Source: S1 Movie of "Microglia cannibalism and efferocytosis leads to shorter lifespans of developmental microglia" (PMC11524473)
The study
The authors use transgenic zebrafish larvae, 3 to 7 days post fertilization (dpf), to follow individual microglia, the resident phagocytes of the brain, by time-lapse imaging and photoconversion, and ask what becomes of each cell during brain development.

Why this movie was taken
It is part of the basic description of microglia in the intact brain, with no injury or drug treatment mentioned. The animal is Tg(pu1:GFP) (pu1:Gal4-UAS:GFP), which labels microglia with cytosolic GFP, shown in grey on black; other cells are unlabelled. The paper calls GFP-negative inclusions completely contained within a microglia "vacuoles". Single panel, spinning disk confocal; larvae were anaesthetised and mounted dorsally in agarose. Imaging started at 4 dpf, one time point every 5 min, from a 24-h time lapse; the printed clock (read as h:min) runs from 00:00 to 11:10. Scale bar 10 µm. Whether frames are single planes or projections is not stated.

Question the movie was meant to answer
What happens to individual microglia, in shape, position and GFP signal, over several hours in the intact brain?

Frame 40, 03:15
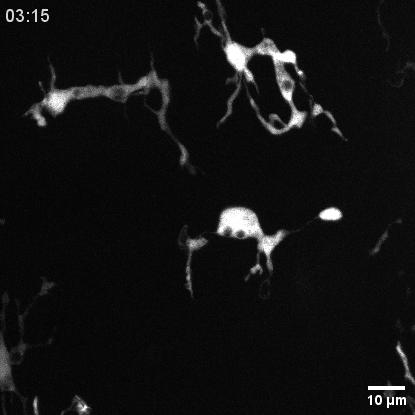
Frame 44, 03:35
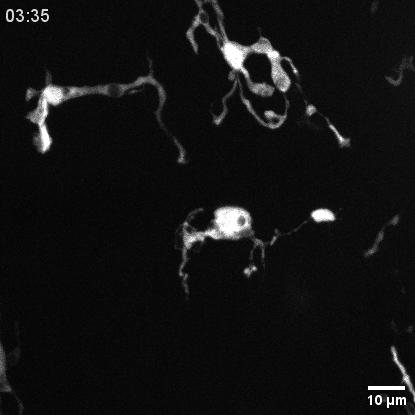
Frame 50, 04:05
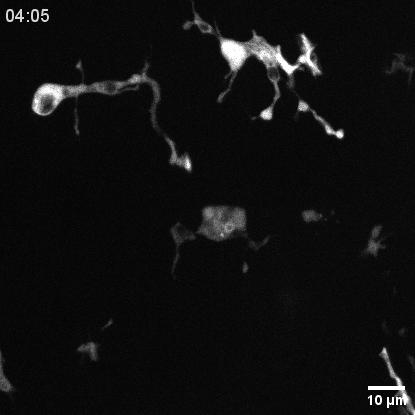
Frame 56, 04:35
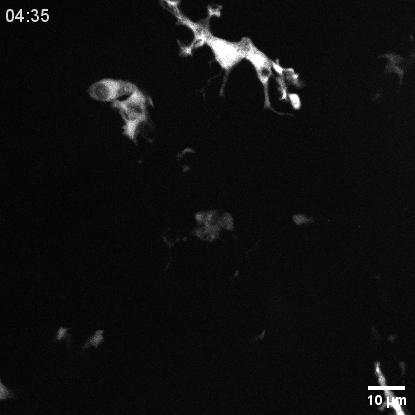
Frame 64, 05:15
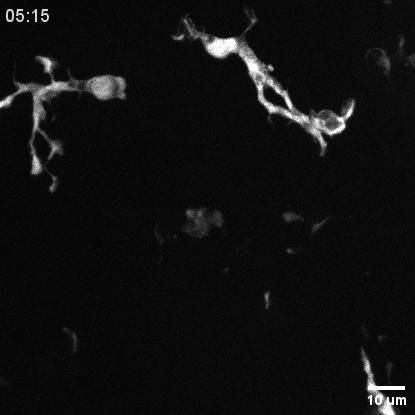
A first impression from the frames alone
A microglia in uninjured brain loses its cytosolic GFP within minutes and leaves a non-fragmented ghost. The cell is bright at 03:45-03:50 and faint by 04:05, while its neighbours stay bright. The body keeps roughly its size and position, and a branch trace stays in place. No round of blebbing into apoptotic bodies is seen. Rapid loss of a soluble protein without fragmentation fits plasma membrane permeabilisation (lytic, necrosis-like death) better than classical apoptosis. No injury is mentioned, so this may be a normal fate of developmental microglia. GFP quenching or local defocus is less likely, because the remains stay faint for hours at a fixed spacing from the ovoid.

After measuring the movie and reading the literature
A dying brain microglia leaks out its contents
In an uninjured young zebrafish brain, one microglia (1 of 1 followed closely here) loses most of its internal fluorescent protein within about 15-20 minutes without breaking into apoptotic bodies and leaves a faint remnant for about three hours; the authors made the movie to show this death and attribute such deaths to necroptosis.

What cannot be shown comes first. The movie has no permeability dye, membrane marker or death reporter, and the light dose was not varied. Membrane rupture, necroptosis and cause are therefore inferred. I followed one cell closely.

That cell's GFP loss is real. The central microglia, with small vacuoles and an ovoid at the end of a long branch, loses 82% of its summed body signal between frames 47 and 51, while the top neighbour's rises. The left neighbour's sum does fall by about 23%, but it stays bright and is moving. True frame-wide dimming, at frames 26-31, affects every cell and recovers. A faint remnant keeps a constant distance from the ovoid, although its measured area falls by more than half, so the claim of constant size is not supported. No apoptotic bodies are seen. About three hours later another microglia covers ovoid and body.

S6 is the same recording and shows extra cells, probably from other depths. The cell fades there in the same frames, which argues against defocus. The authors mark it as alive until frame 49 and dead from frame 50.

Lytic death is the best explanation. In S6, 3 of 9 marked tracks, including this cell, show abrupt loss that I checked by eye. The other six, and 2 of 2 in S7, gave no clean drop in an automated measure confounded by drift. S2 is mixed: one measure falls in one frame and another does not. There is no clean independent repeat in the four other recordings opened, so I claim nothing general from my own counts.

The paper already makes this its main point. It reads sudden loss of cytoplasmic label as necroptosis, reports no apoptotic bodies in ten deaths, and finds less debris with Nec-1 and NSA. Z-VAD also lowered debris, so apoptosis is not excluded at population level. Minutes-long burst release is known from cultured necroptotic cells.

Small remainders: this cell kept long processes at death, as did the S6 cell at frame 20, while the paper describes retraction in most. The ovoid faded one frame before the body, which its smaller volume may explain. Near a third cell one fragment faded with the body and another did not.

One caution: all 11 death marks detected in S6 and S7 switch within the first eight hours. The authors report that imaging did not raise death; S1 Fig was not available to me. The finding is real, sensibly interpreted and already published.

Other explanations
1. Defocus or z movement (about 0.03). For: S1 may be a plane or substack. Against: the cell also fades in S6, which shows extra cells (I infer more depths), and branches stay in register at fixed spacing. No z-stack is available to test it directly.
2. Bleaching or illumination change (about 0.02). For: frame-wide dimming occurs at f26-31, and the left neighbour's sum falls about 23% at f47-52. Against: the top neighbour's sum rises and the S6 neighbour stays at 253-251.
3. Apoptosis followed by secondary lysis (about 0.08). For: Z-VAD lowers debris. Against: no apoptotic bodies here; the paper finds no caspase-3 or PSVue on microglial bodies. Untested in this cell.
4. GFP quenching in an intact cell (about 0.03). Against: no recovery or movement, and the remnant is covered by another microglia. Untested by pH sensor.
5. Imaging or mounting as the cause of lytic death (0.1-0.15; concerns cause, so overlaps the best explanation). For: 9 of 9 detected S6 markers and 2 of 2 in S7 switch at f20-95 (01:35-07:50), though the caption says throughout 24 h. Against: the authors report no increase with time-lapse; that figure (S1 Fig) was not available. Light dose was not varied.

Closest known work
Nearest: PMC11524473 (source; opened): same movie, same cell marked dead, same interpretation. Left as new: only the order of loss between the body and ovoid, and the 3-h ghost, in 1 cell.
PMC11527359 (primer; opened, keyword passages): some microglia shrink and burst, debris taken up by neighbours; no compartment timing in the passages read.
PMC6203740 (opened, keyword passages): cultured L929 cells release HMGB1-mCherry in burst (about 7 min) or sustained (about 109 min) mode in necroptosis. Same: minutes-scale loss of a fluorescent protein. Differs: culture, nuclear protein, MLKL sensor.
PMC10055159 (preprint of the source): tried, not in the open collection.
PMC6994697: seen in search only, not opened.

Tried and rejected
Tested and rejected: global dimming (top neighbour and S6 neighbour steady) and defocus (S6), with the limits given above. Not claimed: a rate of abrupt deaths, because marker photometry gave clean drops in only 3 of 9 S6 and 0 of 2 S7 tracks. S2 downgraded from a repeat to mixed, since the brightest-pixel measure did not change and bright rims and processes remain. The first draft said markers fall in about nine hours; death switches are at 01:35-07:50, and only the trailing squares reach 09:00. Marker clustering is not proof of phototoxicity. The bright-area trend over 24 h mixes drift and other cells and was not used.

